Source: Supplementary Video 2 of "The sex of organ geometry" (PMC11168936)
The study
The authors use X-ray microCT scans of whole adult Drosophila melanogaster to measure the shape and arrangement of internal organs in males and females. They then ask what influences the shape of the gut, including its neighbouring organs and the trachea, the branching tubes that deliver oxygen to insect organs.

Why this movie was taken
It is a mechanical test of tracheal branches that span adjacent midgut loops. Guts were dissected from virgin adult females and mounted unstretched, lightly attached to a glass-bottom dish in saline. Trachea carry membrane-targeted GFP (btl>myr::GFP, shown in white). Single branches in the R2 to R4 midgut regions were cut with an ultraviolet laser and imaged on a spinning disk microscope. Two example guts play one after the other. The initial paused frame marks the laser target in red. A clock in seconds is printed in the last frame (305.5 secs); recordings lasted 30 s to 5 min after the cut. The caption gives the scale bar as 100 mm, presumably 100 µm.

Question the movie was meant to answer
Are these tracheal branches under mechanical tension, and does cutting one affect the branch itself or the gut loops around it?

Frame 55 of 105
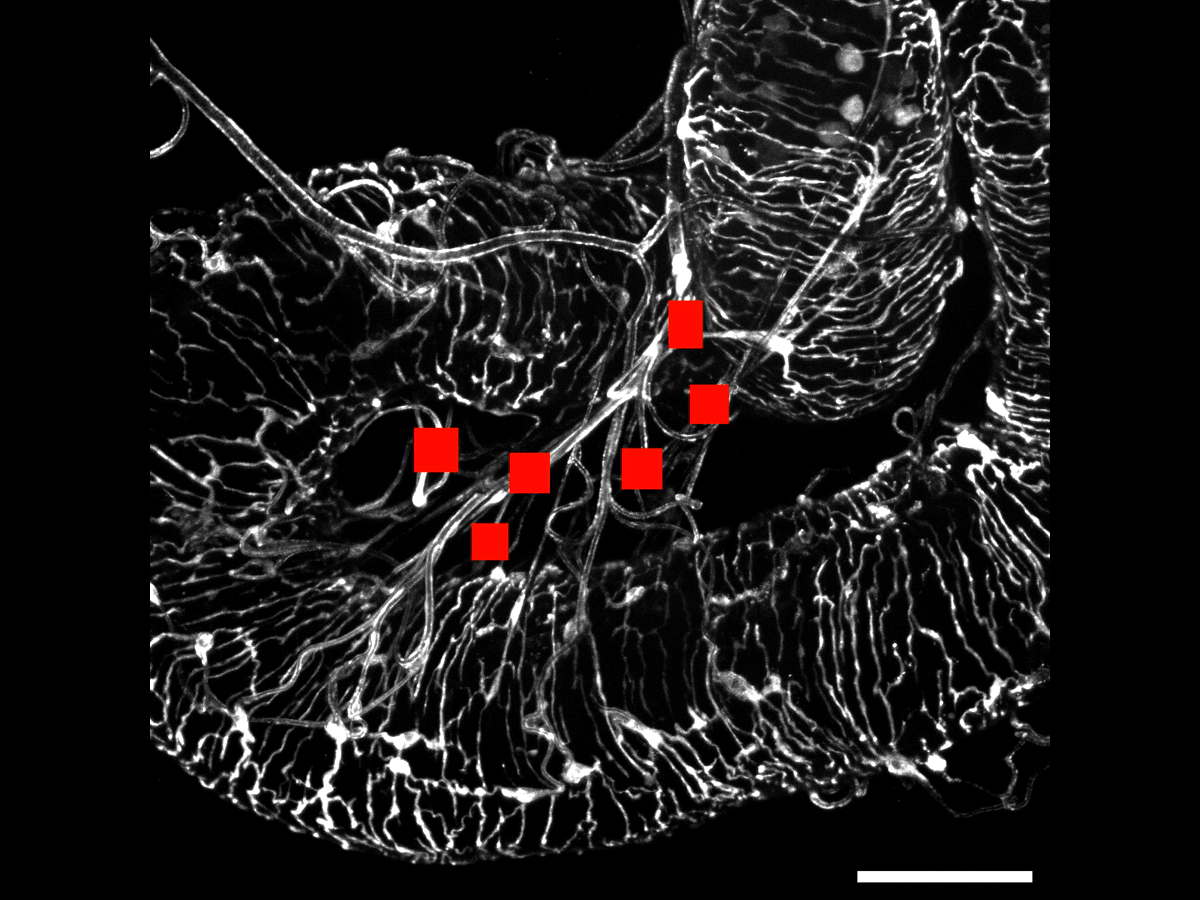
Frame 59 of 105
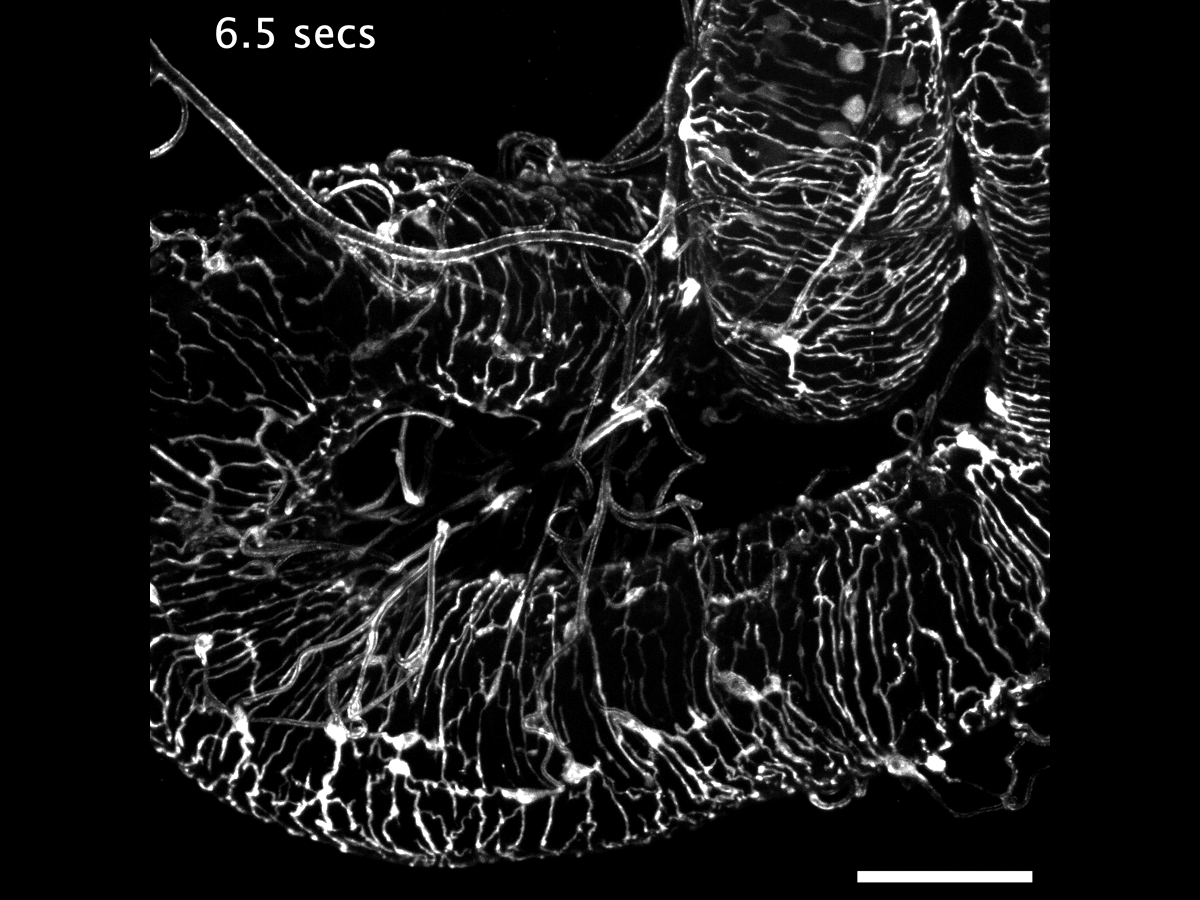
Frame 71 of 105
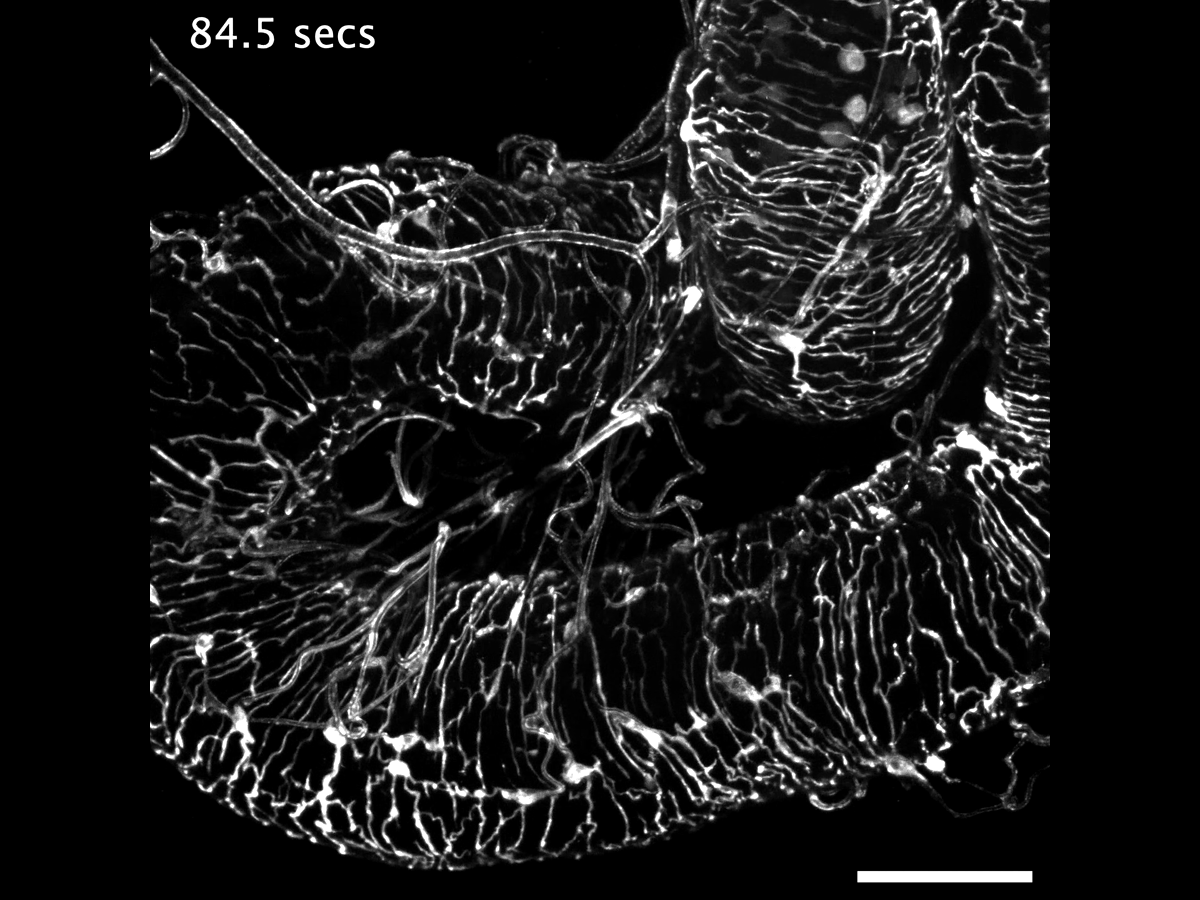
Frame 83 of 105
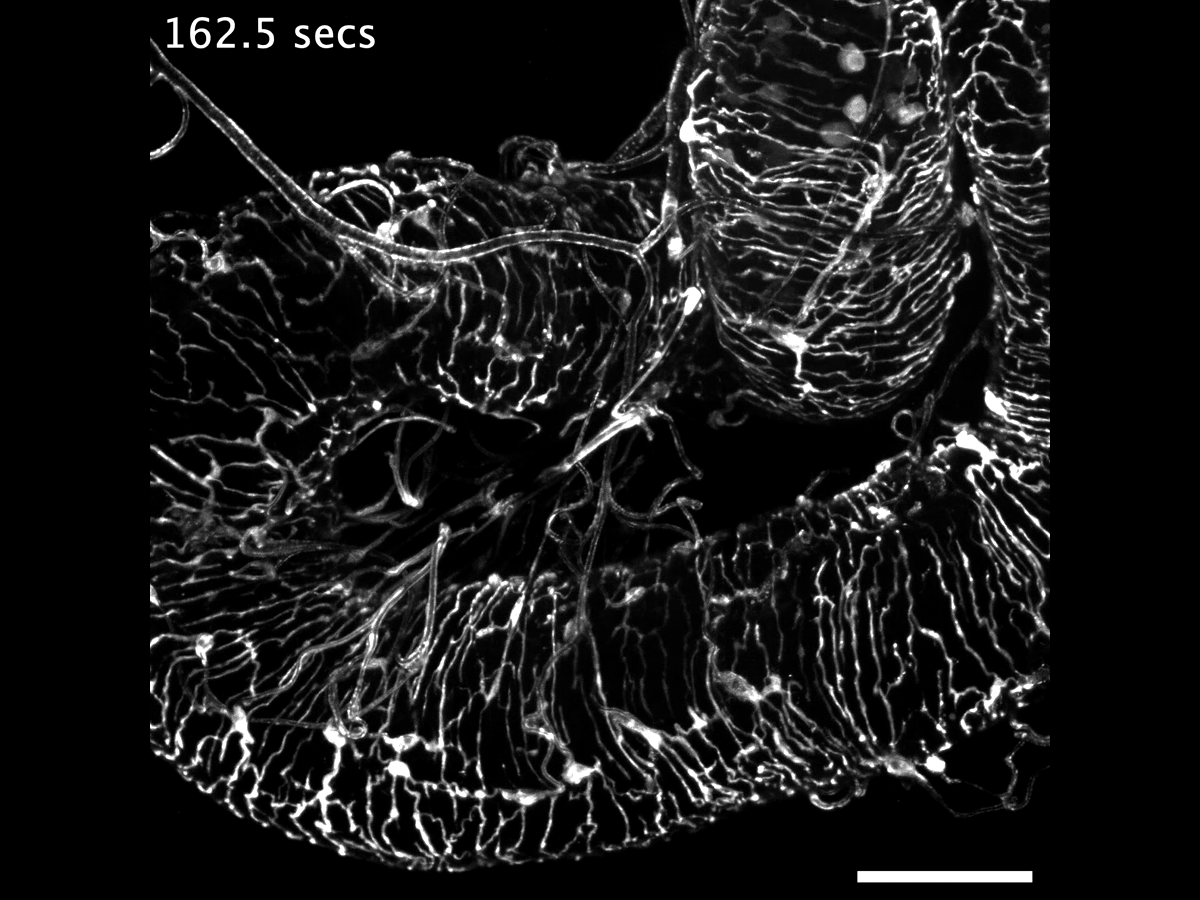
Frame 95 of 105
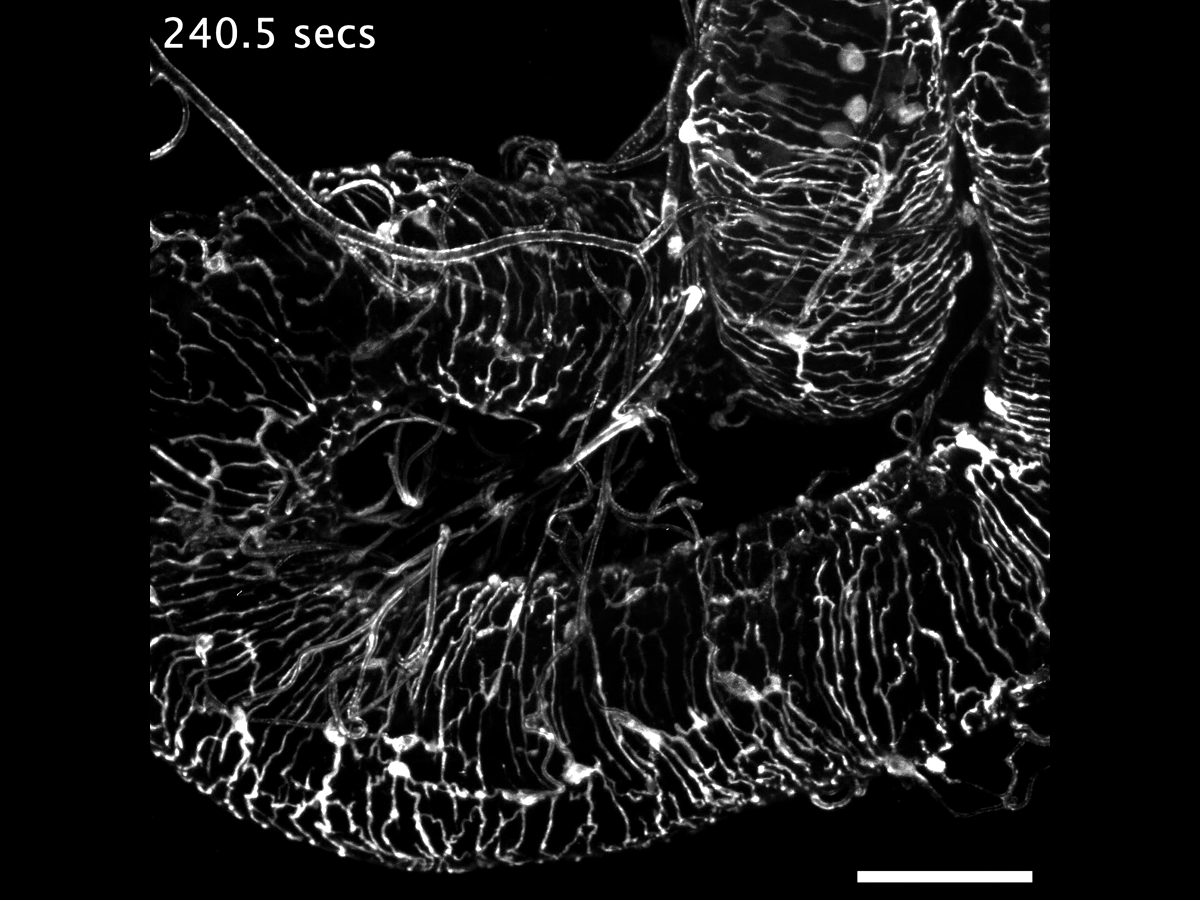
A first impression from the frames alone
A tube that looks cut refills with membrane signal from both ends within about 80 s and keeps bright beads along it. Seen: the tube is interrupted at 6.5 s, beaded at 26–39 s, continuous by 84.5 s, and still carries bright swellings at 305.5 s. Established: membrane-anchored GFP diffuses laterally, so a bleached but continuous membrane can refill. Inference: this is an accidental photobleaching recovery experiment. It suggests the tracheal membrane survived at a site that appeared cut, so darkness in the first frame is not proof of severing. The persistent beads could be pearling of an injured or unloaded membrane tube, or local cytoplasmic swellings. Fast resealing of a partly broken tube is a less likely but more interesting reading.

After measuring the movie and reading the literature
A laser-darkened airway strand refills from both ends
One fly-gut airway strand that seemed cut by the laser had most likely only lost its glow, because fluorescence crept back in from both ends over five minutes along the same path between the same two points.

Airway branches that tie neighbouring loops of the fly gut together were shot with an ultraviolet laser to ask whether they are under tension. In the second gut six spots were hit, several on bundles of strands. The first reader noticed that one strand at the uppermost spot looked broken and later looked whole.

What could not be tested comes first. There is no marker of the tube wall, no depth information and no low-power control, so the cause of the change is inferred. A diffusion fit was possible but indecisive: over the full recording it does worse than a uniform-fill description, and the fitted constant varies with the window.

The refilling itself is real, in 1 strand. It is visible before the shot. In the first frame after it, roughly 15 µm is dark. Signal then returns in order: 26 s at 10.5 µm along the path, 52 s at 12.3, 91 s at 14.0, 123.5 s at 15.8-17.5, and from the other side 19.5 s at 22.8, 52 s at 21.0 and 91 s at 19.3. The order holds after each position is scaled to its own final brightness, under four tracing settings. The field as a whole dims slightly. Uniform brightening would not give this order, though a tilted strand drifting through focus is not fully excluded.

Two details need correcting. At 84.5 s the centre is still faint, with half-recovery near 110-160 s, and it remains the dimmest point at 305.5 s. The bright beads belong mostly to neighbouring stubs and thin filaments and were there at 6.5 s, so pearling of this tube is not supported.

The simplest reading is accidental photobleaching: the laser erased the membrane label but left the strand in place, and unbleached label spread in. Both-ended filling was traced at 1 of 7 targets. One more, the leftmost, shows a front from one side. Target brightness rises at 3 of 6 targets in this gut, one of them partly through movement, and not at the other 3. The single cut in the first gut stays open with a retracted stump to 316 s. So real cuts are common and this is the exception.

A break too small to see, or a broken membrane on an intact cuticle, would look alike.

The paper reports recoil in 22 of 25 guts and, in the passages read, does not mention bleaching or surviving strands. Its conclusion is not threatened, because recoil is movement, not darkness. A published protocol already warns that a weak laser only bleaches tracheal terminal cells. This is an ordinary caution with one measured example.

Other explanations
1. Focus change or drift into view: about 7%. For: 7 px local y drift; a fixed box on a neighbouring double tube changes from 42 to 24. Against: half-times ordered from both sides in all 4 settings. A tilted strand rising through focus could in principle mimic part of this. 
2. Strand cut, then resealed or regrown: about 5%. For: a tiny break is not resolvable. Against: no visible retraction of its two sides at 6.5 s while a neighbouring branch at that target did retract; graded fill. 
3. Cell membrane broken but cuticle intact, membrane spreading back along it: about 8%; not separable without a cuticle marker. 
4. A strand outside the cutting plane, bleached by the defocused beam: a version of the favoured explanation; projection cannot tell. 
5. Pearling of the injured tube: disfavoured; spots sit mainly on neighbours and were present at 6.5 s. No pre-cut comparison of the spots was possible because the bundle covers them.

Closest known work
PMC10366990 (opened at passages), Recoil Measurements in Drosophila Embryos: laser microdissection in embryonic tracheal terminal cells. It says power too weak for ablation 'will only cause bleaching of the fluorescent signal but will not rupture the cytoskeleton'. Same: tracheal cells and the principle that darkness is not cutting. Differs: embryo, two-photon laser, GFP actin reporter; no refill along an apparently cut branch in the passages read. What is left as new: one worked example in an adult gut tracheal strand, with ordered two-sided refill beside truly cut neighbours. 
PMC10221041 (opened at passages): FRAP review on plasma membranes; general principle; no D value taken from it. 
PMC2726581 (opened at passages): two-photon axotomy; no bleach-versus-cut test in the passages returned. 
PMC3415426, PMC4479983 (search results, not opened): FRAP analysis methods.

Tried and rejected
First automatic route for the left loop followed the wrong side; replaced with a hand-placed path. That path shows an ordered front from the upper stub only; the other end falls over time because a bright neighbour drifts off the path. A line across the middle target showed no convincing refill at most positions, although faint lines appear in stills; not counted. Fixed-box dark controls were contaminated by moving neighbours: the box between trunk and side branch rises from 6 to 16. The gut 1 line was crossed by the moving stump, so the images carry that control. A secure diffusion constant was not obtainable.

